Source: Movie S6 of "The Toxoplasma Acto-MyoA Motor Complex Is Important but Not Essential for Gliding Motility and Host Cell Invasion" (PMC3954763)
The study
The authors make conditional knockouts of components of the parasite's actin-myosin machinery, using rapamycin-induced DiCre recombination, and test tachyzoites for gliding, host cell invasion and egress. GAP45 is a protein previously described as the membrane receptor that anchors the myosin A motor complex at the inner membrane complex.

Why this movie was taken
It belongs to the time-lapse analysis of extracellular gap45 knockout parasites. The caption describes the parasite shown as crescent shaped. Green is YFP, switched on when the floxed gap45 gene is excised, so it marks a knockout parasite; it appears over a grey transmitted-light-like background. Single panel. Parasites were placed in HBSS on glass dishes coated with fetal calf serum (no host cells needed) at 37 °C and imaged with a 20× objective. One frame per second; printed clock (min:s) runs 00:00 to 01:20. White scale bars are drawn, but their length is not stated for this movie.

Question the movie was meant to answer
Does a parasite lacking GAP45 move on the coated surface, and if so, along what path, how fast and how steadily?

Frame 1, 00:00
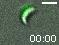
This is a lone *Toxoplasma* tachyzoite, a crescent-shaped cell whose curvature is held by subpellicular microtubules and the inner membrane complex, flattened sacs lying just beneath the plasma membrane. In the standard model of gliding, myosin A sits in the narrow gap between these membranes, anchored to the inner membrane complex through GAP45. It pulls short actin filaments rearward. The filaments are coupled to adhesins secreted at the apical tip and stuck to the substrate, so the cell slides forward without changing shape. On coated glass, wild-type tachyzoites are known to glide in circles or helices at roughly a micrometre or more per second, and to twirl upright.

Removing GAP45 should leave the motor without its anchor, so the experiment asks whether any traction remains. The YFP in this parasite reports that gap45 has been excised; it does not measure how much GAP45 protein may persist.

At the start, the mutant lies on its side as a smooth, strongly curved crescent with tapered ends, so its cortical skeleton appears intact overall. The YFP is displaced toward the convex side of the body, which may be channel misalignment or movement between exposures. One frame cannot show whether the parasite is attached or gliding, nor which end is apical.

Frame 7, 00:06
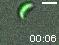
The knockout parasite shifts position and pivots, but it does not yet glide. Over the first four seconds the crescent turns clockwise by roughly 30 degrees, then swings most of the way back within about one second. By 00:06 it has moved by about a quarter of a body length, more sideways toward its convex face than along its long axis. A gliding tachyzoite should follow its leading tip along its own curve, because the motor pulls along the body, so this broadside, reversing motion does not look like motor traction.

The parasite is probably loosely held or free in the fluid. Swings and shifts of this size are about what thermal motion could give an unanchored cell, perhaps with some flow or stage drift. A weak or intermittent pull, or a flexible attachment at one point, is still possible; back-and-forth pendulum gliding on one contact is known in *Toxoplasma* (PMC11631758). The crescent keeps its curvature throughout, so the whole body is moving and not bending. The apical end still cannot be identified.

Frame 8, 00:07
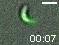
The knockout parasite has probably begun to glide. In this one second the crescent advances along its own curve: the lower tip moves forward around the arc, the opposite end follows into the space the body had occupied, and the long axis turns by nearly 50 degrees. The step covers roughly a third of a body length. The image scale of the paper's other circular-gliding movies implies that the scale bar is about 5 µm and this cell a little over 6 µm long. The step is then about 2 µm, within the speed range known for wild-type circular gliding.

Thermal motion would not favour the body's own curve, so traction is now the better explanation, though one step cannot exclude a passive pivot. If this is gliding, the lower tip is probably apical, and some force reaches the substrate despite gap45 excision, through residual GAP45, another motor anchor or a different mechanism.

The YFP now runs ahead of the leading tip instead of lying on the convex side. It was probably recorded slightly later than the transmitted image, while the parasite kept advancing.

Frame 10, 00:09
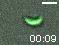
The knockout parasite is now clearly gliding in an arc. For two more seconds it turns the same way, with the same tip leading and the rear tip following through places the body has just occupied. Its long axis turns by about 85 degrees. Three successive steps along the body's own curve make thermal motion or a passive pivot unlikely and support the leading tip being apical.

The advance is uneven: over half a body length in the first second, then much less, roughly 3.5 then 1.3 µm/s. Motor pull may vary, or adhesions may be engaging and releasing unevenly. The YFP overlaps the body better as it slows, as expected for movement between exposures.

The path is counterclockwise as displayed, the direction known for wild-type circular gliding (PMC3906025), so the machinery's usual handedness may persist. Traction thus remains after gap45 excision, though residual GAP45 cannot be ruled out, and no full circle is complete yet.

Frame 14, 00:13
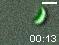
The knockout parasite keeps gliding along the same arc, but more slowly and in small pulses. Over these four seconds it advances about 0.6 body length and turns roughly 60 degrees, still counterclockwise. The same tip leads, and the rear tip ends up about where the middle of the body lay at 00:09. The average is just under 1 µm/s, near the lower end of known wild-type speeds.

The turn comes as about 30 degrees in the first second, only 5 in the next, then about 15 and 10, so speed falls to 0.6 µm/s, recovers to 1.3 and drops below 0.5. Traction is therefore maintained but uneven, perhaps because fewer motors or adhesions engage, or because some contact resists the pull. Wild-type gliding also varies, so the slowdown cannot be blamed on GAP45 loss.

Since 00:06 the parasite has completed slightly more than half a circle with its curvature preserved, strengthening the case for directed gliding. Leftover GAP45 could be supporting it, or a related anchor such as GAP70, which normally recruits myosin A only at the apical cap (PMC4231161).

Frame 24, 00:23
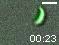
The knockout parasite has stalled after its half circle. Over ten seconds it turns less than 10 degrees, nearly all by 00:15, and then lies still: its second-to-second displacement stays below about 3% of a body length, with no sustained rocking. Net speed is therefore close to zero, against roughly 1 µm/s just before.

It wandered far more during the loose swings before 00:06, so it is probably now held firmly on the coating. Adhesion without progress could mean that too few motors are engaged, that actin filaments are poorly coupled to the adhesins, or that adhesins are not released. Wild-type tachyzoites also pause: the one in the paper's companion movie stops for about two to six seconds between runs and also rests far longer. This stop alone therefore cannot be blamed on GAP45 loss. It does argue against steady flow or drift as the cause of the earlier arc.

The YFP stays slightly offset toward the concave side while the cell is still, so a small fixed channel misalignment adds to the displacement seen during movement.

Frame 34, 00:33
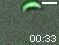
The knockout parasite has escaped its stall and resumed circular gliding, so the traction machinery was interrupted and not lost. It makes no net progress until about 00:27, then the same tip leads counterclockwise, turning the body by just over 30 degrees in two seconds. It creeps until 00:31, then turns another 75 degrees or so by 00:33. In that last burst the rear tip passes where mid-body lay, an advance of about 0.6 body length, at near 1 and then 3 µm/s.

This stop-and-go could mean that force builds until a restraining adhesion gives way, or that motors and actin re-engage intermittently; the frames cannot separate these. The restart at wild-type speed shows that gap45 excision does not by itself limit this parasite to slow gliding, though persisting GAP45 remains possible.

The turn since 00:06 now totals nearly 320 degrees, with handedness and curvature preserved. The small YFP offset here matches the one seen at rest and need not mean reporter loss.

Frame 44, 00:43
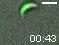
The knockout parasite has stalled again and is only now starting to move, so its traction looks episodic rather than simply slow. After the burst it coasts forward by about a tenth of a body length, mostly within the first second, then holds its position from about 00:36 to 00:41. By 00:43 it has turned about 10 degrees in the same counterclockwise sense and advanced another tenth of a body length, reaching only about 0.5 µm/s.

The YFP, recorded slightly later than the transmitted image, already lies well ahead of the leading tip and leaves the rear tip bare, so the parasite is probably accelerating within this second. That lead makes the front seem to outrun the rear, but the crescent itself has not visibly stretched.

The pause could again reflect motors or actin that disengage and re-engage, or adhesions that must yield before the body can follow. The cumulative turn is about 335 degrees, just short of a full circle.

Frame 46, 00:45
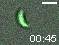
The knockout parasite has broken out of its second pause with a strong burst and has now turned through a full circle. In the first second the body swings roughly 60 degrees counterclockwise and the rear tip is drawn to about where mid-body lay. In the next it adds only about 20 degrees. The advance is over half a body length, then about a quarter, or roughly 3.7 then 1.5 µm/s.

Leading and rear ends travel almost equally, so the body moves as one stiff crescent along its own curve. The burst therefore does not show which end had been held: an adhesion anywhere under the cell could have let go, or motors and actin could have re-engaged.

The cumulative turn since 00:06 is now nearly 420 degrees, with the same tip leading. Bursts at or above typical wild-type speed show that substantial traction survives gap45 excision, although long stalls lower the average. Residual GAP45 or another anchor remains possible.

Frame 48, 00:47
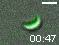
The knockout parasite speeds up again without pausing, so one burst now runs into the next. It turns about 40 degrees counterclockwise in the first second and nearly 60 in the other, with the same tip leading. It advances about a third and then half of a body length, with speed rising from roughly 2.2 to 3.2 µm/s, at or above typical wild-type circular gliding.

The crescent follows its own curve without visible stretching, as expected if adhesions release at the rear about as fast as new ones engage at the front, so force goes into travel. Steadier motor or actin engagement would look the same. The YFP runs well ahead of the body at 00:46, as expected when the next step is large.

Since 00:43 the parasite has turned about half a circle, and nearly 520 degrees since 00:06. Its traction machinery can therefore run continuously for a few seconds after gap45 excision, using residual GAP45, another anchor or another mechanism.

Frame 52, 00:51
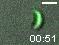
The knockout parasite keeps gliding but has lost the speed of the preceding burst, so it is still applying traction, only less effectively. It turns nearly 30 degrees counterclockwise in the first second, then only about 10 in each of the next three. The total is about 60 degrees and just under half a body length. Speed falls from 3 µm/s before to 1.3 and then about 0.5 to 0.6 µm/s.

The crescent creeps along its own curve with neither end lagging clearly, so nothing points to a held rear. Weaker motor or actin engagement, or slower formation of productive adhesions, would explain this, as would friction spread along the body.

The cumulative turn is about 575 degrees, over one and a half circles. The slow seconds come at the orientation of the first stall, which might reflect a sticky patch of coating, but the body lies about a quarter of its length from where it stalled then, so coincidence is possible. Handedness and overall curvature persist.

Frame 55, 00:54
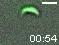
The knockout parasite has regained speed without first stalling, so the previous slowdown was a dip in traction and not the start of a third stop. It turns nearly 90 degrees counterclockwise in three seconds: about 15 in the first, then about 35 in each of the others. The rear tip follows the arc past where mid-body lay, an advance of roughly 0.8 body length, with speed climbing from 0.7 to 1.7 and then 2.6 µm/s.

The speed returns only after the parasite has turned past the orientation of its first stall, so a local patch of higher friction there remains possible. Changing motor, actin or adhesion engagement fits equally well. The parasite looks stretched at 00:53, with YFP ahead and a YFP-poor rear, but this is probably movement between exposures and not true extension, since its compact crescent is back at 00:54.

The cumulative turn is now just over 660 degrees, with the same tip leading. Substantial traction keeps returning after gap45 excision, though residual GAP45 remains possible.

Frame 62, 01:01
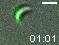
The knockout parasite drops almost to a standstill right after its recovery, then breaks free, so its traction remains episodic. Until 00:59 it creeps only a little over 10 degrees, nearly all of it in the first second and with a slight backward swing at 00:56. It advances about a fifth of a body length, near 0.2 µm/s. By 01:00 it has turned about another 8 degrees, then nearly 30 more by 01:01, accelerating through 0.9 to 1.5 µm/s.

The YFP again runs far ahead of the transmitted body at 01:01, so the parasite is probably still gaining speed within that second. The body itself keeps its length and both ends travel about equally, so the restart does not reveal where it was held. An adhesion may have yielded, or motors and actin may have re-engaged.

This third near-stall came 10 to 20 degrees short of the orientation of the second, but about a quarter of a body length away on the surface, so a shared sticky patch is possible but weakly supported. The turn now totals about 710 degrees, nearly two circles, with handedness preserved.

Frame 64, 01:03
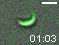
The knockout parasite turns its restart into the fastest sustained glide so far, so its traction machinery again delivers strong, directed force straight after a near-stall. It turns nearly 80 degrees counterclockwise in each of these two seconds, with the same tip leading. The rear tip reaches where mid-body lay, then follows further around the arc: about half a body length each time, or roughly 3.1 then 3.4 µm/s. That is at or above typical wild-type circling speed.

The ends travel similar distances and the crescent keeps its length, so neither end visibly holds the body back. Adhesions are probably forming and releasing in balance, although stronger or steadier motor and actin engagement would look the same. The tighter turning at this speed suggests a body pivoting slightly as it glides.

The parasite has passed two full circles, at nearly 870 degrees. Persisting GAP45 or another anchor could still supply this force.

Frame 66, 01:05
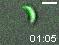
The knockout parasite extends its fast glide to a fourth second, making this its strongest sustained run so far, although it is already easing. It turns about 47 degrees counterclockwise in the first second and 42 in the next, with the same tip leading. It advances about a third of a body length each time, or roughly 2 µm/s, down from above 3 but still within the known wild-type range.

Neither end consistently outruns the other, so nothing shows one end holding the body back. Adhesion and release are probably nearly balanced while the motors pull somewhat less, though the frames cannot show either process directly.

The parasite sweeps through the orientation of its first stall, and of the later slowdown, at about 2 µm/s. No obstacle therefore holds it at that orientation every time, although its circle has shifted on the surface. The turn totals about 955 degrees, over two and a half circles. Residual GAP45 or another anchor could still sustain this traction.

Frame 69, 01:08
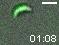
The knockout parasite loses speed but does not stop, so its traction weakens after the fast run and then persists. It turns about 90 degrees counterclockwise in three seconds (roughly 35, 38, then 21), with the same tip leading. It advances about 0.7 body length, at about 1.6, 1.9 and then 1.1 µm/s, within the usual wild-type range.

The rear tip keeps up throughout, lagging at most slightly in the last second, so the loss of speed is better read as weaker pull, or more friction under the whole body, than as a held rear. Fewer engaged motors, less actin coupled to adhesins or fewer productive adhesions would all fit. The parasite is now at about the orientation of its second stall and just past that of its third, so the next seconds will test whether something there slows it.

The rear tip is YFP-poor again, as expected if the parasite is still advancing between the two exposures. The turn totals about 1,050 degrees, nearly three circles, with curvature and handedness preserved.

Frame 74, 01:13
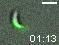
The knockout parasite slows to a creep, then accelerates again, so weak traction gives way to effective gliding without a visible stop. It turns nearly 25 degrees counterclockwise in the first second, only about 15 over the next two, about 14 by 01:12, then roughly 33 by 01:13. Speed falls from near 1.4 to about 0.5 µm/s, then rises through 0.9 to 1.7. The image between 01:09 and 01:11 is a repeat of the one at 01:00, clock included, so its apparent backward swing is not a reversal, and the parasite's true position at 01:10 is unknown.

The creep begins just past the orientation of the second and third stalls, which weakens the idea of a fixed trap there but allows a modest drag. Motor or actin engagement that fluctuates and recovers fits equally well. At 01:13 the YFP runs far ahead while the crescent keeps its length, so the parasite is probably still accelerating within that second.

The turn now totals about 1,135 degrees, just over three circles, so directed traction persists after gap45 excision; residual GAP45 remains possible.

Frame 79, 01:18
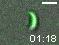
The knockout parasite completes a fast step, brakes to a halt, then breaks into another fast glide, so its traction still comes in episodes. It turns nearly 60 degrees counterclockwise by 01:14, covering over half a body length at about 3.7 µm/s. It does not turn in the next second, adds about 15 degrees by 01:16, then about 25 and 70. Speed drops to about 0.2 µm/s, then climbs through 0.8 and 1.0 to 3.8 µm/s.

Stopping from near top speed within a second, without any change of shape, suggests that traction is cut or a contact grips abruptly; the images cannot tell which. At 01:17 the YFP is far ahead of the body, but this shows the parasite already accelerating and not its front stretching away, because the crescent keeps its length.

This halt falls at an orientation crossed quickly on earlier circles, so a sticky patch met at one orientation cannot explain all the pauses. The turn totals nearly 1,300 degrees, over three and a half circles, with handedness preserved; residual GAP45 is still not excluded.

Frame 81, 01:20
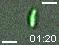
The knockout parasite slows again, then appears to roll. By 01:19 it turns only about 11 degrees further counterclockwise, advancing under a tenth of a body length, about 0.5 µm/s. By 01:20 its crescent looks almost straight, with a slight bow to the opposite side, while its projected length is kept.

A rigid crescent turning about its long axis would look like this, and near-constant length argues against tipping upright. In known helical gliding the tachyzoite rotates 180 degrees about its curved long axis (PMC3906025). The wild-type parasite in the paper's companion movie likewise straightens and then bows the other way within about three seconds as a circling bout ends, so a roll need not be a defect of this mutant. Partial detachment or bending is also possible. A half-circle leap fits the small displacement poorly. The extra scale bar in this last frame makes its continuity less certain.

From 00:06 to 01:19 the parasite turned about 1,310 degrees, just over three and a half circles, averaging about 1 µm/s through repeated bursts and pauses. Directed circular gliding therefore persists after gap45 excision, but this movie cannot separate residual GAP45 from another anchor or mechanism.

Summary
*Toxoplasma* tachyzoites glide when myosin A, anchored beneath the plasma membrane, pulls actin rearward. The actin is coupled to adhesins stuck to the substrate, so the cell moves forward without changing shape. GAP45 is thought to provide the anchor, and YFP marks this parasite as having excised gap45. Until 00:06 it swings loosely, with no directed travel. From 00:07 it glides along its own curve, with the same tip leading counterclockwise for just over half a circle by 00:13. It stalls until about 00:27, moves in bursts to 00:33, pauses again until about 00:42, and completes a full circle by 00:45. Fast runs follow at 00:43–00:47 and 01:01–01:05, separated by slowing (00:48–00:51), a recovery and a near-stall (00:55–00:59). It creeps around 01:10, leaps at 01:13–01:14, halts for a second and bursts again at 01:17–01:18. The turn totals just over three and a half circles. At 01:20 the body appears nearly straight, probably from a roll. Traction therefore survived excision, but it came in episodes.

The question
Yes: this parasite moves in counterclockwise circles, the direction known for wild-type (PMC3906025). The scale of the paper's other circling movies implies a bar of about 5 µm and a cell just over 6 µm long. On that scale it averages about 1 µm/s from 00:06 to 01:19 and reaches 3–4 µm/s in bursts. It is unsteady: about 40% of its one-second steps are below 0.3 µm/s. The paper's wild-type movie gives a comparison: that parasite also pauses, for about two to six seconds within its circling bout, and rests for much longer before and after it, but it circles at about 2 µm/s on average. Stop-and-go is therefore not peculiar to the knockout, although this one spends more of its time stopped. With one parasite of each kind, no frequency or rate defect can be stated. The image at 01:10 is a repeat of 01:00 and must be left out. YFP shows that the gene is lost, not the protein, so gliding entirely without GAP45 is not proven.

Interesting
1. Between stalls the knockout moves at wild-type speed. The myosin A knockout in the paper's companion movie instead creeps at no more than about 0.4 µm/s over ten seconds and rests for minutes. The force here may thus still come from myosin A held by residual GAP45 or another anchor, with unstable attachment or engagement causing the stops. Parasites lacking actin or a myosin light chain can also keep their 3D speed but attach poorly (PMC5242020). The speed contrast is firm for these two cells; the cause is a guess. Traction-force or interference reflection microscopy with wild-type alongside would test it. An apparent lag of the rear tip at restarts does not help, because YFP is recorded later than the transmitted image and runs ahead whenever the cell is about to move fast.

2. The parasite keeps its crescent through nearly all the movie, whereas the knockout in the companion movie is spherical. Other work links GAP45 to cohesion of the membrane layers (PMC4231161), so the intact shape could mean that some protein persists, or that the microtubules suffice. The observation is firm, the cause a guess. Staining the same parasite for GAP45 and GAP70 after filming, and varying the time since rapamycin, would separate these.

3. The nearly straight outline at 01:20 may be a crescent rolling about its long axis. The wild-type parasite shows a similar straightening and reversal of its bow at the end of its circling. Confidence is low to moderate: it rests on one frame, and bending or detachment is possible. Longer, faster three-dimensional imaging would resolve it.

